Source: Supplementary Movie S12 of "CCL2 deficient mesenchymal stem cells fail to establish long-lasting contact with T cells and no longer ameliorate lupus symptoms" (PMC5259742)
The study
The authors put MSCs together with T cells from the spleens of lupus-prone MRL.Fas lpr mice, film them, and test the role of the chemokine CCL2, using knockdown (KD) by siRNA.

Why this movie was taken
It is one of two movies (S11, S12) of mouse T cells mixed with human bone marrow MSCs, control or CCL2-KD. The file has no caption. Some large cells are tinted green and others red, with tracks in both colours, so both MSC types may share the dish, but this and which colour is which are not stated. In the mouse MSC version, MSCs were red (CMTMR) and T cells green (CFSE); that may not apply here. One panel: phase contrast with fluorescence and superimposed tracks. One image every 2 min for 3 h, which fits the 91 frames; the printed clock is hard to read. Scale bar 70 µm.

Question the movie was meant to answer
How do T cells move around and contact human MSCs, and does this depend on the MSCs' CCL2?

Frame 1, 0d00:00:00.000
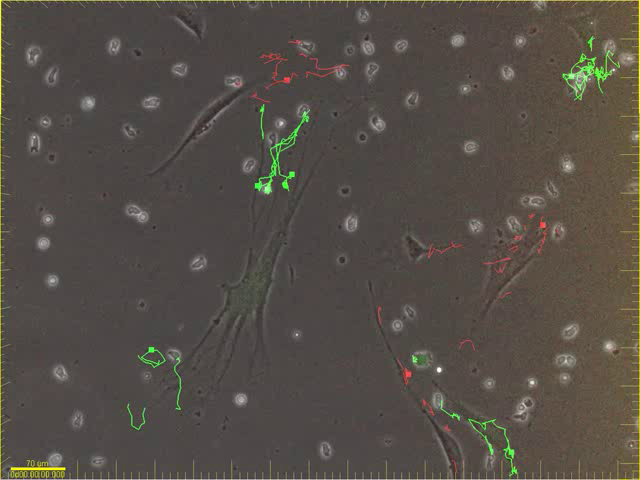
Human bone marrow MSCs and mouse T cells share this dish. The MSCs are large, anchored stromal cells. In other work, unstimulated human MSCs express the suppressive factors prostaglandin E2 and TGF-β, and add tryptophan depletion by IDO once interferon-γ induces it (PMC7077055); such short-lived or local signals should act best on T cells that come close. CCL2 is one candidate for bringing them close: secreted by MSCs, it can bind CCR2 on T cells, and human CCL2 is thought to act on mouse cells. Because T cells from lpr mice lack functional Fas, they survive and accumulate, which makes outside restraint matter more. If CCL2 recruits or holds T cells, those near knockdown MSCs should approach less often or leave sooner.

At the start, the MSCs are well spread: one large stellate cell with the green label extends processes over hundreds of micrometres, while others are slender spindles. The slender MSC and the long spindle faintly carry the red label, like the broader red-labelled MSC, so contacts can be compared between the two labels. T cells are scattered between them, mostly without contact. Many are elongated, suggesting the polarised shape of crawling cells; others are round and probably resting, loosely attached, preparing to divide or dying. Which label marks the knockdown is unknown. Tracks are already drawn near the MSCs, so they probably summarise later movement of selected T cells and do not yet show recruitment.

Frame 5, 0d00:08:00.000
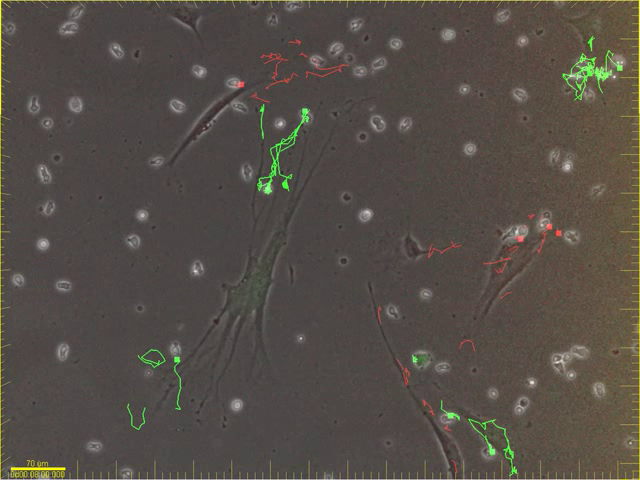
T cells are finding MSCs by active crawling, and several reach the same one. One T cell travels roughly 50 µm in about 6 min to the red-labelled MSC beside it, joining another at the cell's edge, while a third arrives at its nearby tip. That is about 8 µm/min, typical of amoeboid, actin-driven T-cell migration and too directional for drifting. A local chemokine such as CCL2 could draw them there, but chance encounters and integrin adhesion could give the same gathering. T cells also join a small cluster away from any MSC body, so clustering alone is not evidence for MSC attraction.

Some contacts already persist: T cells stay at process tips of the large green-labelled MSC. The slender MSC near it withdraws its tail by about 25 µm and extends its opposite end, where a T cell remains, so MSC motility also shapes contact. Markers now follow T cells along the pre-drawn paths, supporting the earlier reading of the tracks.

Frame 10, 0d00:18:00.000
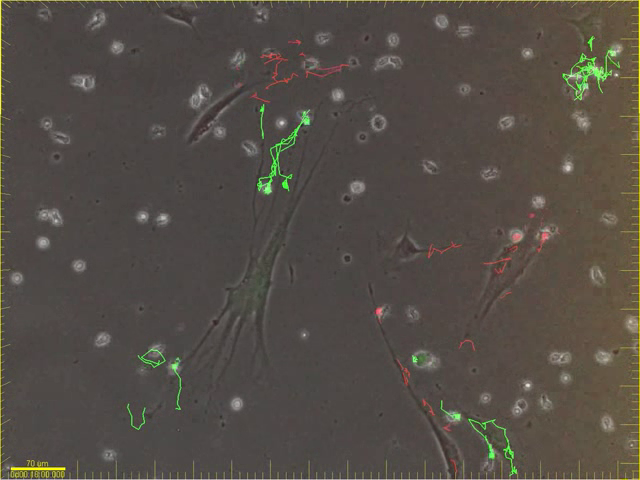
T cells now sort into brief visitors and longer-staying ones. On the slender MSC, the T cell at the leading tip holds on until about 16 min, then leaves. Another crawls roughly 40 µm along the cell's flank and is rounder by 18 min, still beside it. The MSC keeps pulling in its tail, by another 35-40 µm, probably through actomyosin contraction and loss of rear adhesions, and the T cell near that tail ends up farther away. Contact can therefore end through movement of either partner.

Elsewhere, a T cell docks on the long spindle MSC by about 14 min and stays, and two remain on the red-labelled MSC. T cells at the large green-labelled MSC's processes also persist, suggesting adhesion, though low motility could look the same. Away from MSCs, a crawling T cell meets a round one and separates within minutes, a useful baseline for chance contact. Markers mostly come and go with nearby T cells but are repositioned only about every 4 min, so the tracks probably record selected contact episodes, with timing good to a few minutes, rather than whole T-cell paths.

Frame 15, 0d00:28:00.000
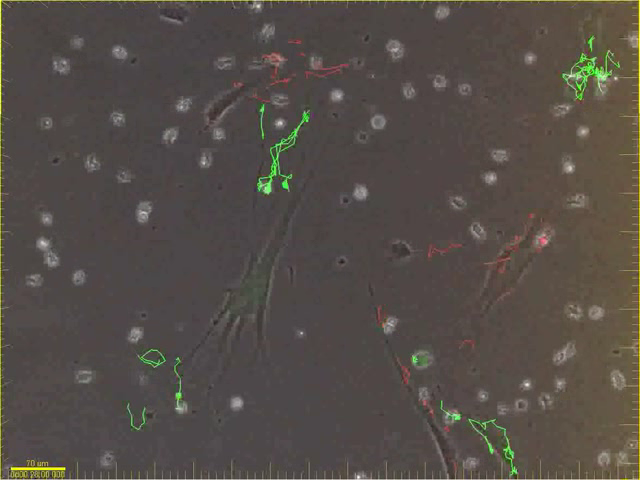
Contacts are turning over with both MSC types, so T cells touching an MSC are not committed to staying. The red-labelled MSC keeps one of its two T cells; the other leaves by about 26 min. At the large green-labelled MSC, a T cell leaves the upper process by about 24 min, while another remains between the processes. A third crawls about 50 µm from the lower process, near 5 µm/min, and its contact marker persists, perhaps because it follows a faint extension. The fading of fine processes may be image quality, not withdrawal.

The slender MSC shortens its rear by a further 20-25 µm as a T cell crawls in toward its leading end, still some 30 µm short of it. A T cell pair beside its flank separates, and a crawler meets a round T cell near its tail for a few minutes, then moves on. Far from MSCs, another crawler leaves a round T cell and returns to it. Such revisits without an MSC partner mean that repeated contact alone cannot demonstrate CCL2 attraction; integrins or confined wandering could also produce it.

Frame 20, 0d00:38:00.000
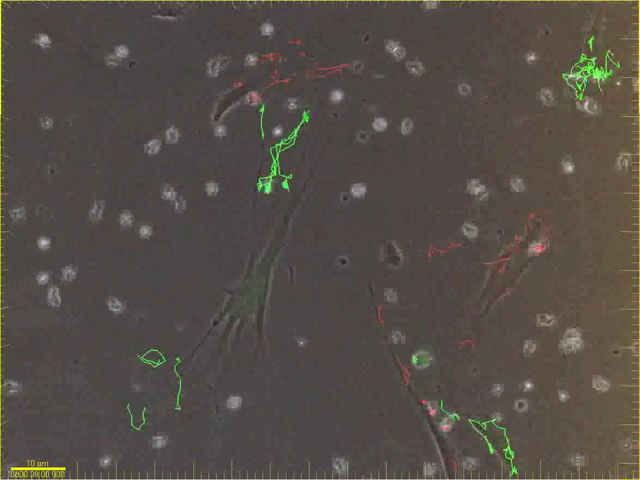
Contacts keep turning over, and one T cell appears to switch partners. It carried a contact marker of the green set beside the small green-labelled MSC until about 36 min. By 38 min it lies against the long spindle MSC with a marker of the other set, having moved only a few micrometres. Crowding of stromal cells could produce such a handover without any CCL2 preference. Another T cell had already docked on that spindle by 30 min and stays.

The slender MSC gains a T cell that crawls about 30 µm to its leading end and holds on from about 34 min, after the earlier visitor there has gone. Its rear withdraws only about 15 µm, so retraction is slowing. The T cell near the large MSC's lower process leaves by about 34 min, whereas the one between its upper processes and the one on the red-labelled MSC persist, probably held by integrins.

Away from MSCs, T-cell pairs touch and part within minutes, so MSC contacts lasting tens of minutes exceed this local baseline.

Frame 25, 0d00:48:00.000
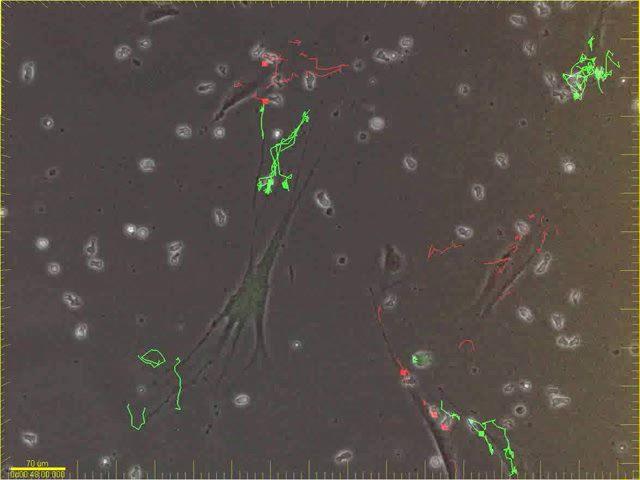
T cells keep arriving at MSCs while older contacts let go. On the long spindle MSC, a third T cell docks by about 44 min after crawling roughly 50 µm alongside its process, while the two earlier ones stay. A T cell also gains a contact marker at the small, faint green-labelled MSC next to the spindle by about 46 min.

At the slender MSC's leading end, new T cells crowd in by 44-48 min, one of them marked by 46 min. Of the two closest to the tip, one is already slipping away by 48 min, most likely the cell that had held on since about 34 min, so that visit lasted only about a quarter of an hour. The tail there barely shortens, so retraction has probably paused. The red-labelled MSC loses its long-staying T cell at about 46 min, after roughly 40 min of contact, though that cell remains nearby and another crawls close to its tip. Shared adhesive surface or MSC-derived chemokine could explain repeated docking.

T cells can also hold one another: away from MSCs, one pair stays together for the full 10 min while crawling about 70 µm, and another remains joined for 8 min. The large MSC's fine processes are clear again with sharper focus, supporting the view that they never withdrew.

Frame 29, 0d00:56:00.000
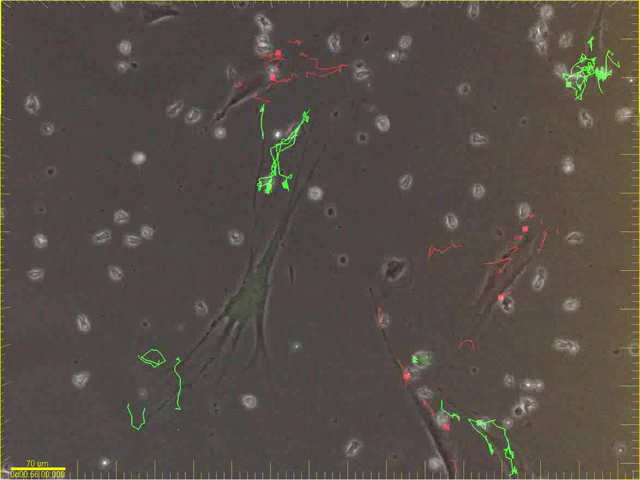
T-cell contacts are redistributing between MSCs rather than simply accumulating. The red-labelled MSC, left empty at 46 min, regains a T cell at its upper tip by about 50 min and a second on its lower flank by 54 min. The same surface can therefore be reoccupied within minutes, as expected from persistent adhesive sites, local chemokine or frequent chance encounters. The long spindle MSC loses one of its three contact markers by 54 min, so arrivals no longer clearly outpace departures there.

The T cell slipping off the slender MSC's leading end is free by about 50 min and crawls roughly 40 µm, about 5 µm/min, to the large green-labelled MSC's process tip. It thereby passes from a red-labelled to a green-labelled MSC. Two newer arrivals hold the slender MSC's leading end, both marked.

Another T cell crawls onto the large MSC's upper process, then rounds up beside it by 52 min, resembling a stop signal. Yet a T cell far from any MSC rounds up at the same time, so rounding alone does not show MSC-induced arrest.

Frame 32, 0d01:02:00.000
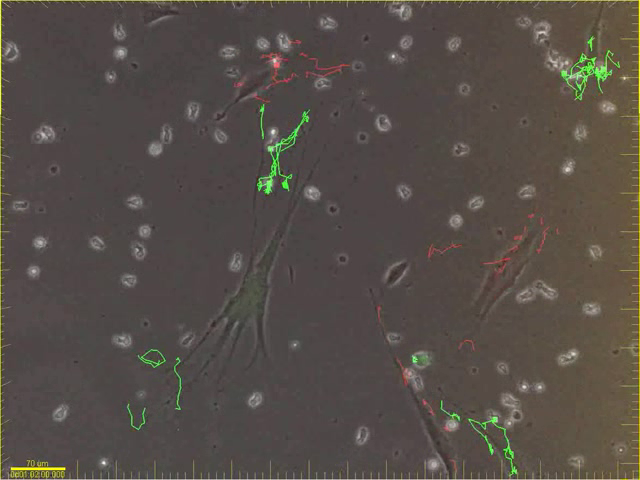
T cells are now releasing MSCs, but this loss may be normal turnover. The red-labelled MSC empties again: its upper-tip visitor leaves by about 58 min, and the lower-flank T cell detaches by 62 min and touches a neighbouring T cell instead. At the slender MSC's leading end, one of two T cells leaves while the other stays.

A vanished marker does not always mean departure, because both remaining markers on the long spindle MSC disappear while T cells still lie against or very near it.

Arrivals continue at the large green-labelled MSC. One T cell gains a contact marker at its upper processes by 62 min, and an unmarked crawler travels about 45 µm to reach or nearly reach its lower process, so marked tracks may miss encounters. At the small green-labelled MSC, the T cell marked since 46 min keeps its marker while creeping along.

Away from MSCs, a round T cell elongates, moves roughly 20 µm and rounds again. Rounding can therefore be a reversible pause in motility, rather than death or MSC-induced arrest. These exchanges do not yet separate CCL2 attraction from chance encounters and adhesion.

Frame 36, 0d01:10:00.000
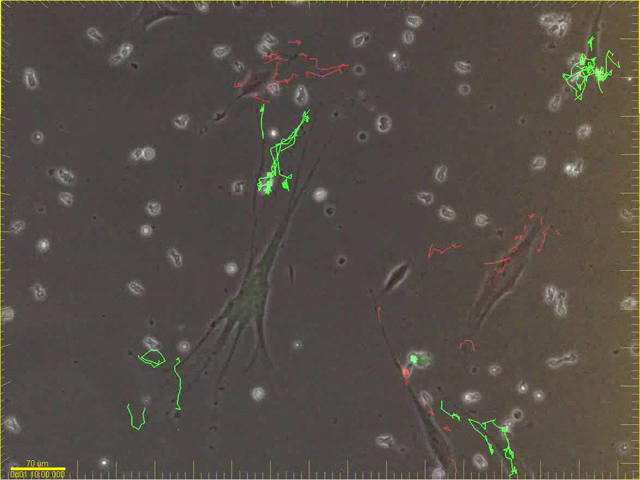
T cells at the large green-labelled MSC now show that attachment and crawling can coexist. One marked T cell slides about 35 µm down the upper processes in 8 min and joins the T cell lodged there, perhaps guided by adhesion to the process. An unmarked T cell crawls almost 70 µm, about 8-9 µm/min, toward the same place, but by 70 min it slows and rounds up roughly 25 µm short of the lodged cells. It could be pausing on its own, or responding to something the MSC or its T cells release; contact is not needed to stop it.

At the slender MSC's leading end, the remaining T cell leaves its marked spot by about 68 min, ending a stay of about 20 min. Another has already crawled in along the flank, so turnover continues. The red-labelled MSC stays empty, while the spindle regains a contact marker.

Several T cells near the large MSC round up without clear contact, possibly pausing. Away from MSCs, a crawler meets a round T cell and stays about 4 min, so holding is not MSC-specific.

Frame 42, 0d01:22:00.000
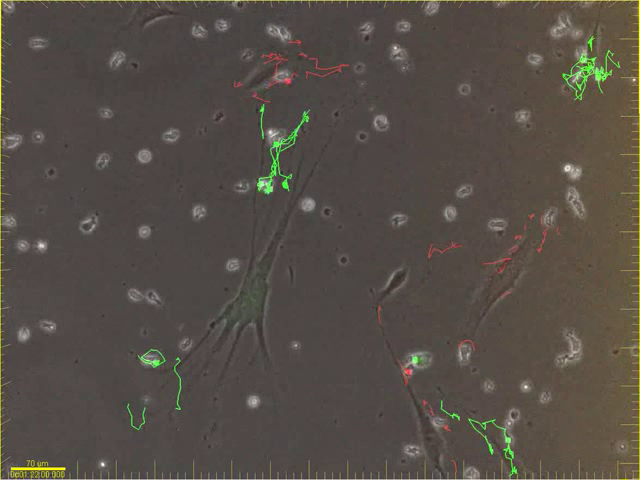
T cells repeatedly enter the large green-labelled MSC's upper processes by a similar route, suggesting that this region has persistent adhesive guidance or a local attractant. A crawler gains a marker there by about 76 min and moves roughly 50 µm inward by 82 min, probably ending against a round cell, while the earlier occupant stays deeper in. A second T cell is marked near the lower processes from about 74 min and barely moves, although any extension linking it to the MSC is unresolved.

On the slender MSC, the flank visitor becomes marked and creeps about 25 µm toward the leading end. Behind the shortened tail, dark material now looks detached, possibly a remnant left by rear release. The spindle's marked contact persists, while T cells reach both tips of the red-labelled MSC without markers.

Away from MSCs, a crawler leaves its round partner by about 76 min, and two others meet by 82 min. CCL2 dependence therefore remains unresolved.

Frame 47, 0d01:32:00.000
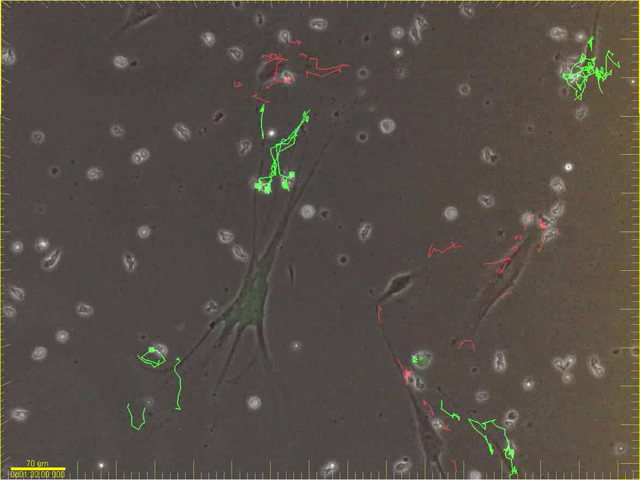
T cells gather at the upper tip of the red-labelled MSC while its lower tip empties. Neighbouring T cells crawl in by about 86 min, partly as a touching group, and four or five cluster there by 92 min, though only one gains a marker, from 90 min. T cell-T cell adhesion or chance could build this cluster as well as a chemokine.

At the large green-labelled MSC, the inward-moving T cell leaves its round neighbour, travels roughly 45 µm further and reaches the deep part of the upper processes by about 88 min, settling on a separate arm from the earlier residents. This is another entry along the same path, favouring persistent guidance. The T cell near the lower processes circles about 20 µm, staying local while motile.

The slender MSC shortens by a further 25 µm or so, so its retraction had not ended, yet its T cell holds on. The T cell at the small green-labelled MSC also keeps its marker, now for about 46 min.

Far from MSCs, a large round T cell elongates by 92 min with no neighbour arriving. No cleavage furrow or second cell is resolved, so renewed polarisation is likelier than division.

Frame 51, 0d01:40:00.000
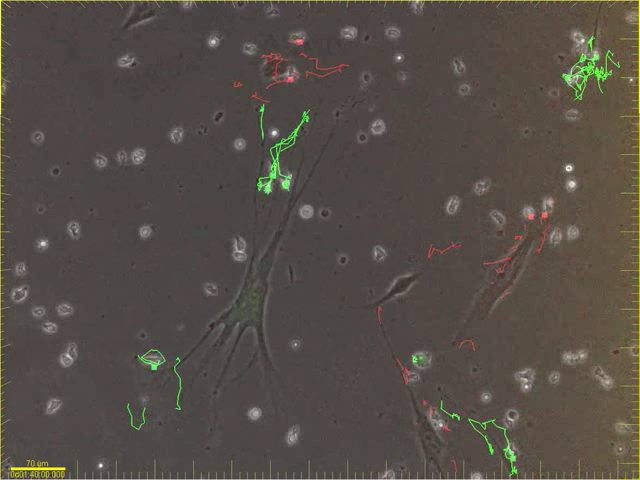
The T-cell cluster at the upper tip of the red-labelled MSC resolves into holders and leavers. By 96 min two T cells carry contact markers there, and by 100 min those two remain while two unmarked neighbours sit roughly 30 µm away. Part of the crowd was therefore probably held by T cell-T cell contact or crowding, with the tip retaining only a few.

The T cell near the large green-labelled MSC's lower processes turns back along its loop and stretches out by 98-100 min, so it stays local without being arrested. Its upper processes keep T cells, though fewer markers remain. The slender MSC holds its T cell, and a second is marked from about 94 min despite lying beyond the visible MSC body. The spindle loses a marker while a T cell remains close.

Away from MSCs, one T cell crawls about 80 µm in 8 min, around 10 µm/min, without any stromal partner, and two others meet. Such intrinsic motility could by itself supply frequent chance encounters, leaving CCL2's role open.

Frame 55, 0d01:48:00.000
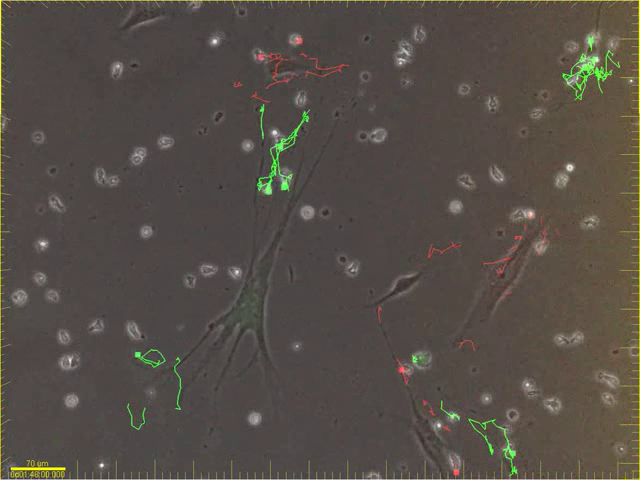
T cells exchange places at the MSCs while total occupancy changes little. On the slender MSC, a marked T cell loses its contact by about 104 min, after some 30 min, and moves roughly 30 µm toward the large green-labelled MSC's upper processes. Another, waiting nearby, docks by 106 min on the opposite side, the rear from which the MSC has been withdrawing. The red-labelled MSC keeps one marked T cell at its tip, and an unmarked one comes to lie on the adjacent flank, so marker loss again understates proximity. The spindle regains marked contacts by 108 min.

The T cell that circled near the large MSC's lower process finally leaves, about 45 µm away by 108 min, so any local retention was reversible. Two T cells stay deep between the upper processes, probably held by adhesion.

Beside this MSC's body, a T-cell pair separates without a marker. Farther away, what looks like one large two-lobed cell is two T cells that came together at about 98-100 min and now overlap, so this is contact and not division. CCL2 dependence remains untested by these exchanges.

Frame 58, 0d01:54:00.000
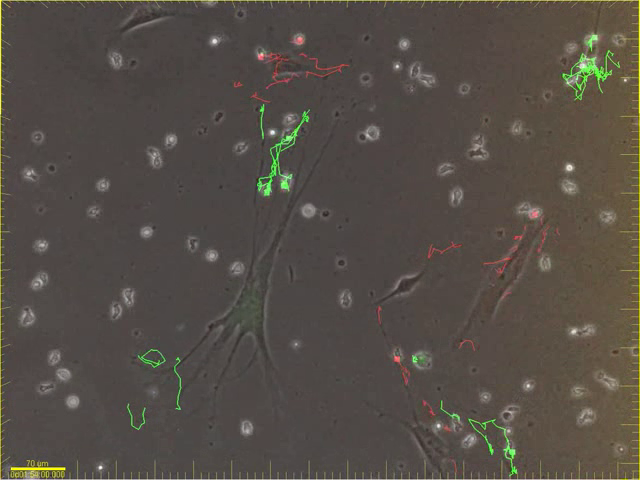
T cells' hold on MSCs differs sharply between sites, with stable residence at some and brief passage at others. Two T cells stay lodged deep between the large green-labelled MSC's upper processes, and the slender MSC and red-labelled tip keep their marked contacts, consistent with adhesion. By contrast, the red-labelled MSC's flank visitor creeps roughly 25 µm and separates from its edge, while the spindle's lower marked T cell crawls away by 114 min. The spindle itself is changing shape: it starts to push a thin new process sideways from its body by about 112-114 min, which will alter where T cells can hold it.

Farther out along the large MSC's processes, a marked T cell backs outward by about 15 µm as an unmarked crawler approaches. This path therefore carries traffic both ways, favouring contact guidance over a one-way attractant.

Away from MSCs, one T-cell pair separates within minutes while another stays joined. The overlapping T cells that met at about 100 min come apart again by about 112 min, so T cells can hold one another for some 12 min without any MSC. The T cell that left the lower process pairs with another T cell.

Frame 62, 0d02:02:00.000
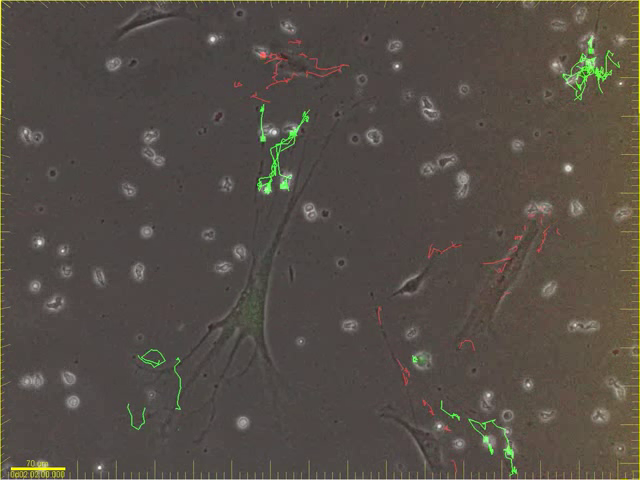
A T cell divides in this interval. Beside the large green-labelled MSC's upper process, a large T cell that has been round and nearly still elongates at 120 min, with its dark interior stretched into a bar, and is cleaved into two equal lobes by 122 min with no newcomer arriving. This is the sequence expected of anaphase and cytokinesis, so some round T cells in the dish are mitotic rather than paused or dying.

MSCs are reshaping the surface that T cells meet. The long spindle MSC spreads its new lateral process to roughly 50-60 µm while its original process thins, and the T cell marked there slips off by 118 min, leaving the spindle without a marked contact. A compact MSC then pulls its tip roughly 25 µm away from that process, mostly after 118 min, probably by contracting and releasing adhesions.

The large green-labelled MSC gains a marked T cell among the outer parts of its upper processes by 122 min, while the two deep residents stay. Beside its body, one unmarked T cell creeps along the flank and a round one elongates and crawls toward it, a reversible pause. The slender MSC loses one of two contacts; two T cells remain at the red-labelled tip although its marker disappears. A second T cell gains a lasting-looking marker at the small green-labelled MSC from 118 min. None of this isolates CCL2.

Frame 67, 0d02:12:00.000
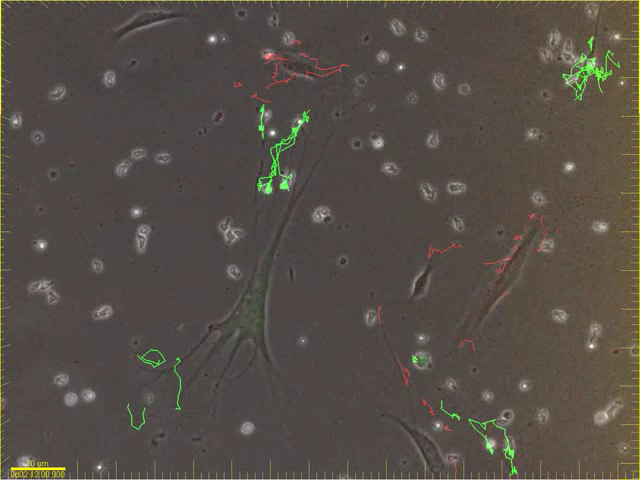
T cells are now clustering with one another more conspicuously than with MSCs. Beside the large green-labelled MSC, three T cells form a touching group by 132 min, one after crawling roughly 60 µm toward it, without holding the MSC body. Farther away, another trio joins by about 126 min and is apart by 132 min. T cell-T cell adhesion and chance meetings can therefore build brief clusters without stromal contact, weakening crowding near MSCs as evidence for CCL2.

The red-labelled MSC's tip loses its pair: by 132 min one T cell lies just beyond the tip and another against the flank, unmarked. At the large MSC, the two deep residents stay while marked T cells farther out shift outward by about 15-20 µm, again showing two-way traffic. The slender MSC keeps its marked contact.

The compact MSC withdraws its trailing end by another 25-30 µm, continuing its retraction, probably through actomyosin contraction. An unmarked T cell crawls up to the spindle's upper process near the place it vacated.

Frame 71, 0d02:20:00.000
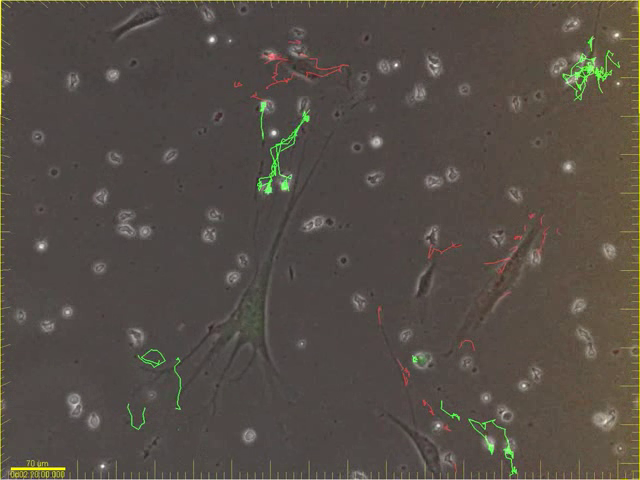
T cells release one another within minutes, so the clustering seen at 132 min was mostly transient. Beside the large green-labelled MSC, the trio loses one member by 134 min and the remaining pair parts by 140 min. A second trio, farther away, has separated by about 136 min, while a group of round T cells touches as a trio, then sheds one and keeps a touching pair. Weak, reversible adhesion or simple collisions would both fit.

One unmarked T cell crawls about 50 µm, roughly 6-7 µm/min, toward the large MSC's lower process, briefly three-pronged as if extending competing protrusions. It nears the place where the earlier T cell circled, but has not clearly docked. At the upper processes, both outer marked T cells move outward another 25 µm or so while the deep pair stays, so retention is site-specific.

A T cell reaches or nearly reaches the compact MSC's upper tip. The crawler near the spindle moves off and the slender MSC keeps its marked contact.

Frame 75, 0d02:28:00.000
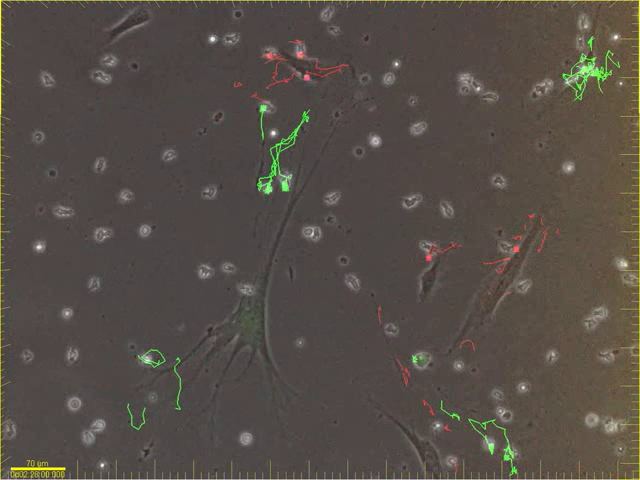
T cells are docking at several MSCs almost together, and one has crossed between them. One of the two outer marked T cells on the large green-labelled MSC's upper processes crawls off the process tip, covers roughly 40 µm and is marked on the slender MSC's flank by 146 min. The outward traffic seen earlier can thus deliver T cells to a neighbouring MSC. The slender MSC now holds three marked T cells, counting one that has held its trailing tip since 106 min, about 40 min, and another marked on its upper side from 142 min.

The arrival at the compact MSC's tip becomes a marked contact by 142 min and stays, and a flank contact on the red-labelled MSC does the same. An unmarked T cell slides about 40 µm along that MSC's opposite flank. The T cell approaching the large MSC's lower process reaches the marked area by 144 min and lingers, so it did dock, while the deep pair stays put. Another reaches the cell body unmarked.

Away from MSCs, crawlers gather around a small round cell by 146 min and one then leaves. Simultaneous gains on different MSCs could be a chance burst of arrivals; without knowing which are knockdown, they cannot be assigned to CCL2.

